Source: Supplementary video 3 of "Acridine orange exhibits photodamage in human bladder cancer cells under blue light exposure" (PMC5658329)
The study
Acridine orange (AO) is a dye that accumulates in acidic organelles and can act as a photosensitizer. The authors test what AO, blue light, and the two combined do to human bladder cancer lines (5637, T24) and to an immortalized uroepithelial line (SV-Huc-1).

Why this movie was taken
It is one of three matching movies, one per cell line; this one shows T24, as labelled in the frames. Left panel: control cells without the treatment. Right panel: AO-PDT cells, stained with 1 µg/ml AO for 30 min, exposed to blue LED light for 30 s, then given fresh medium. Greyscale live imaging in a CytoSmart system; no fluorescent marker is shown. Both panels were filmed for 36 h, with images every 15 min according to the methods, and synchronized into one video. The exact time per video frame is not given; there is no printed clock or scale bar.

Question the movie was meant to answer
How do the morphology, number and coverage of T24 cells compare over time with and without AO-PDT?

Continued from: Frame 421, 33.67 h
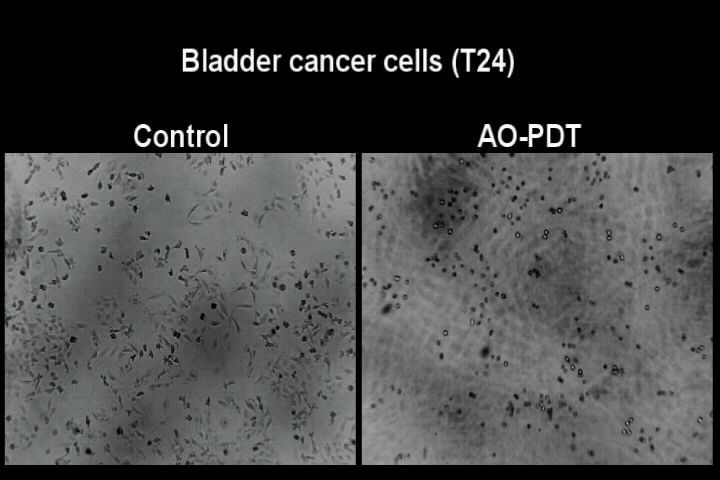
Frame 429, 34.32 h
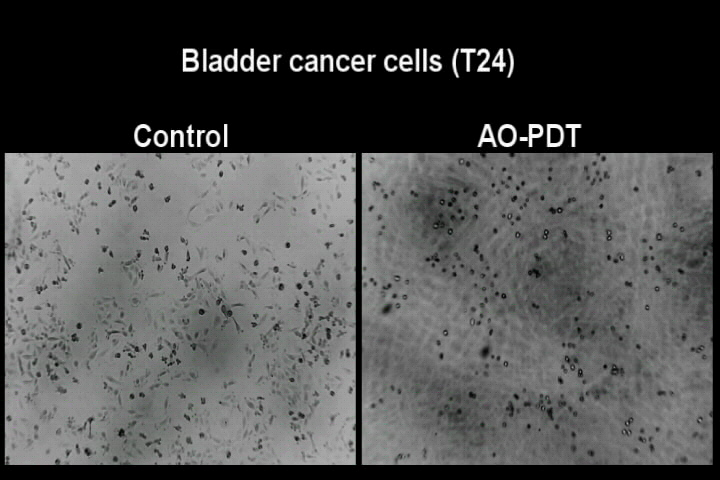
Control T24 cells are rounding up within an otherwise stable colony. A dark, round cell appears at its edge beside a flat spindle by about 34.08 h and by 34.32 h lies roughly two cell widths away; so quick a shift without spreading fits a loosely attached cell. It comes to rest against the flat spindle, which is itself shortening into a rimmed oval, as when a spread cell releases its adhesions and stiffens its cortex on entry into mitosis. Of the two cells that had stayed round for hours, one barely moves, while the other becomes lobed and irregular at its site, blebbing or starting to re-spread. Neither has cleaved, so a normal mitosis is unlikely for them. A long, curved spindle in the upper group also gives way to compact bodies, probably through retraction. The broad, pale cells above the colony keep their margins, so coverage holds over this short interval.

Treated cells keep the same positions and forms, with no recovery or release, so their lasting failure to move continues.

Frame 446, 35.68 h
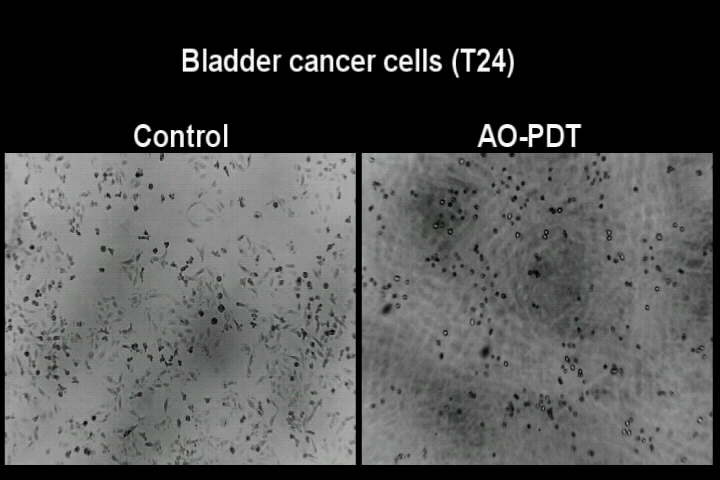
Control T24 cells are still entering mitosis-like rounding as the film nears its end. On the central colony, the shortening spindle becomes a large rimmed round cell by about 34.8 h, and a pale, flat cell below it contracts to a triangle and is a large, dark, round cell at the same site by 34.96 h, where it stays to 35.68 h. Because both were flat, attached cells beforehand, releasing adhesions under cortical tension explains this better than a loose cell drifting in. The loose dark body nearby splits into lobes and then flattens as a small pair, perhaps another division. One of the cells that had stayed round for hours remains so. In the group above, one broad cell keeps its long curved margin, but the pale spindle beside it gives way to small compact bodies, probably by lamella retraction. Parts of the upper substrate remain bare, though far less of the field is empty than at the start.

Treated cells keep their ovals, doublets and dark bodies in place; only the background shading shifts. AO-PDT has thus stopped visible motility and spreading without clearing cells from the plastic. Many are probably dead, but without a viability marker the movie cannot say how many.

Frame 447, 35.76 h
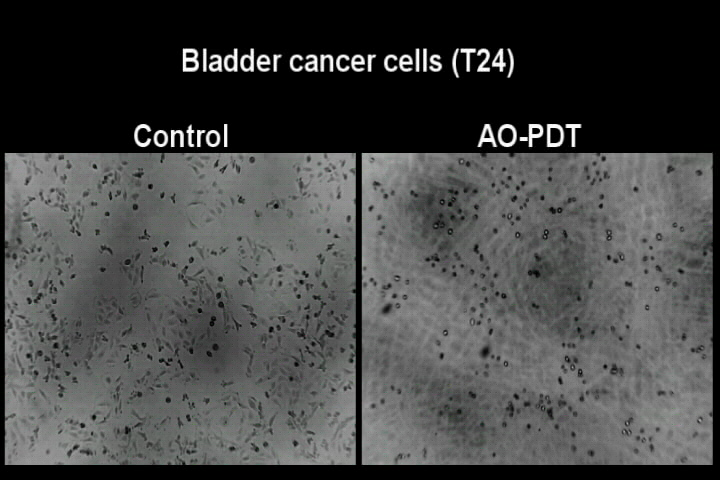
Control T24 cells are still dividing. On the central colony, the large, round cell that had rounded up from a flat one is replaced at its site by two smaller, touching dark bodies, as when an actomyosin ring splits a mitotic cell. Flat, then round for under an hour, then double is the sequence expected of a normal mitosis, although the halves have not yet separated or re-spread. Two more round cells appear just below, where only pale, flat cells could be made out; they may have rounded up in place or rolled in.

Above the colony, a dark spindle shortens into a rounder body, through mitotic rounding or simple retraction, while the broad cell nearby keeps its long curved margin. So many changes in one short step show that a new exposure has arrived.

Treated cells keep the same ovals, doublets and dark bodies, with no recovery, division or release. Their image is a new exposure too, so the stillness is real.

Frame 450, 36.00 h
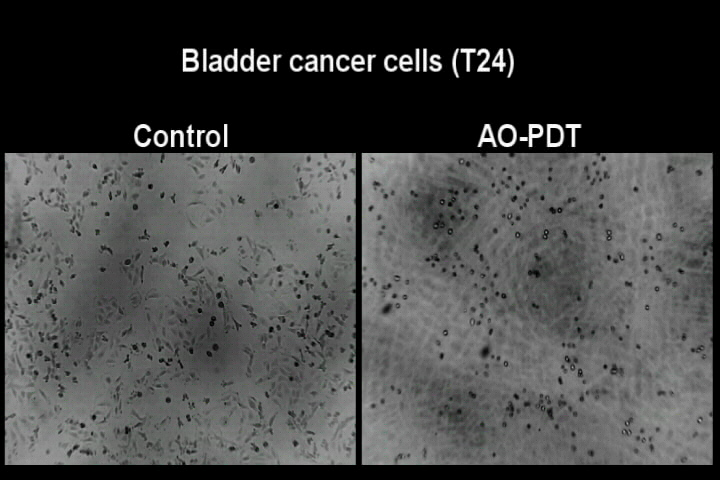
Neither T24 population visibly changes in this last quarter hour, because the film ends on a repeated exposure. In the control, the two touching dark bodies on the central colony neither separate nor flatten, and the two round cells below them stay put, so cleavage there remains probable but unproven. The broad cell above the colony still holds its long, curved margin.

Treated cells end as the same ovals, doublets and dark bodies, with no flat cells or growing colonies between them. Over 36 h, control cells kept crawling, rounding, dividing and re-spreading, and now show roughly two and a half to three times as many countable cells as at the start, with flat colonies over much of the field. AO-PDT cells lost these abilities within hours and did not regain them. Oxidative injury beginning in AO-loaded lysosomes probably led to wider failure and death in many of them, but the movie shows neither the target nor the type of death. Because almost all the bodies remain on the plastic, the damage appears in shape, motility and coverage more than in the loss of cells.

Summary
T24 cells survive and fill space by gripping the plastic, crawling, rounding up, dividing and re-spreading. At 0 h both populations were sparse, and treated cells were still attached spindles and ovals. Control cells were moving within the first hour; by about 4 h almost none held its place, while more than four in five treated cells did, and some treated spindles had shortened. From about 4 h, treated cells condensed one by one, and by 20.20 h most were compact dark bodies or small ovals; a few more darkened as late as 28 to 31 h. Almost all kept their positions to 36 h without visibly re-spreading or dividing. One dark body came loose at about 19.6 h, drifted roughly 25 of its own diameters and lodged against another pair by about 20.8 h.

Control cells divided from about 4 h onward: cells rounded up, split into touching pairs and flattened again at the same site. A small colony left of the centre passed through a cluster of such divisions between about 24 and 28 h and became a mosaic of about a dozen flat cells, and several cells beside the central colony divided together near 27 h. Countable control cells rose roughly two and a half to three times over the film.

AO is known to accumulate in lysosomes and to cause lysosome-mediated cell death when activated (PMC9405350). Lysosomal injury leading to wider failure is therefore a likely cause, but this movie shows only the outcome.

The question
Untreated T24 cells stay varied in shape, become two and a half to three times as numerous and cover much more of the plastic, although bare areas remain. AO-PDT cells lose their spindle shapes, shrink to compact bodies and cover less area, with no visible population growth. The 0, 6.90, 20.20 and 36 h frames show this best.

The movie answers clearly for morphology and for the direction of coverage. It answers for number in the control, but only partly in the treated panel: bodies remain on the plastic, some become hard to see against the growing mottle, and none can be scored as alive or dead. The hours are also approximate, because the file holds about 120 to 125 distinct exposures rather than the 144 expected from 36 h at 15 min. One field per condition gives no measure of variation. Without AO-only or light-only panels, it cannot show that the combination is required.

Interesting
1. Treated cells condense at different times, mostly between about 4 and 20 h. Unequal AO load, lysosome content or antioxidant capacity could explain this. I am confident of the staggering, but not of its cause. Measure AO per cell before illumination, then track each cell with caspase-3/7 and membrane-permeability reporters.

2. Condensed cells hold their positions for many hours, yet at least one came loose and drifted freely. Photo-oxidative cross-linking or residual adhesions may anchor the others. I am confident they persist, but the mechanism is a guess. Apply calibrated flow or trypsin, with and without singlet-oxygen quenchers, and stain adhesions.

3. Control divisions cluster in time within colonies, near 24 to 28 h, which may reflect sister cells keeping a common cycle. A few control cells instead stay round for hours (about 30.9–33.7 h) without cleaving, and one broad patch held two dark bodies from 17.32 to 20.12 h. Delayed mitosis, weak attachment or failed cytokinesis are possible for these. I am fairly confident of the clustered divisions and less so of the rest. Film histone and membrane reporters every few minutes and follow lineages.

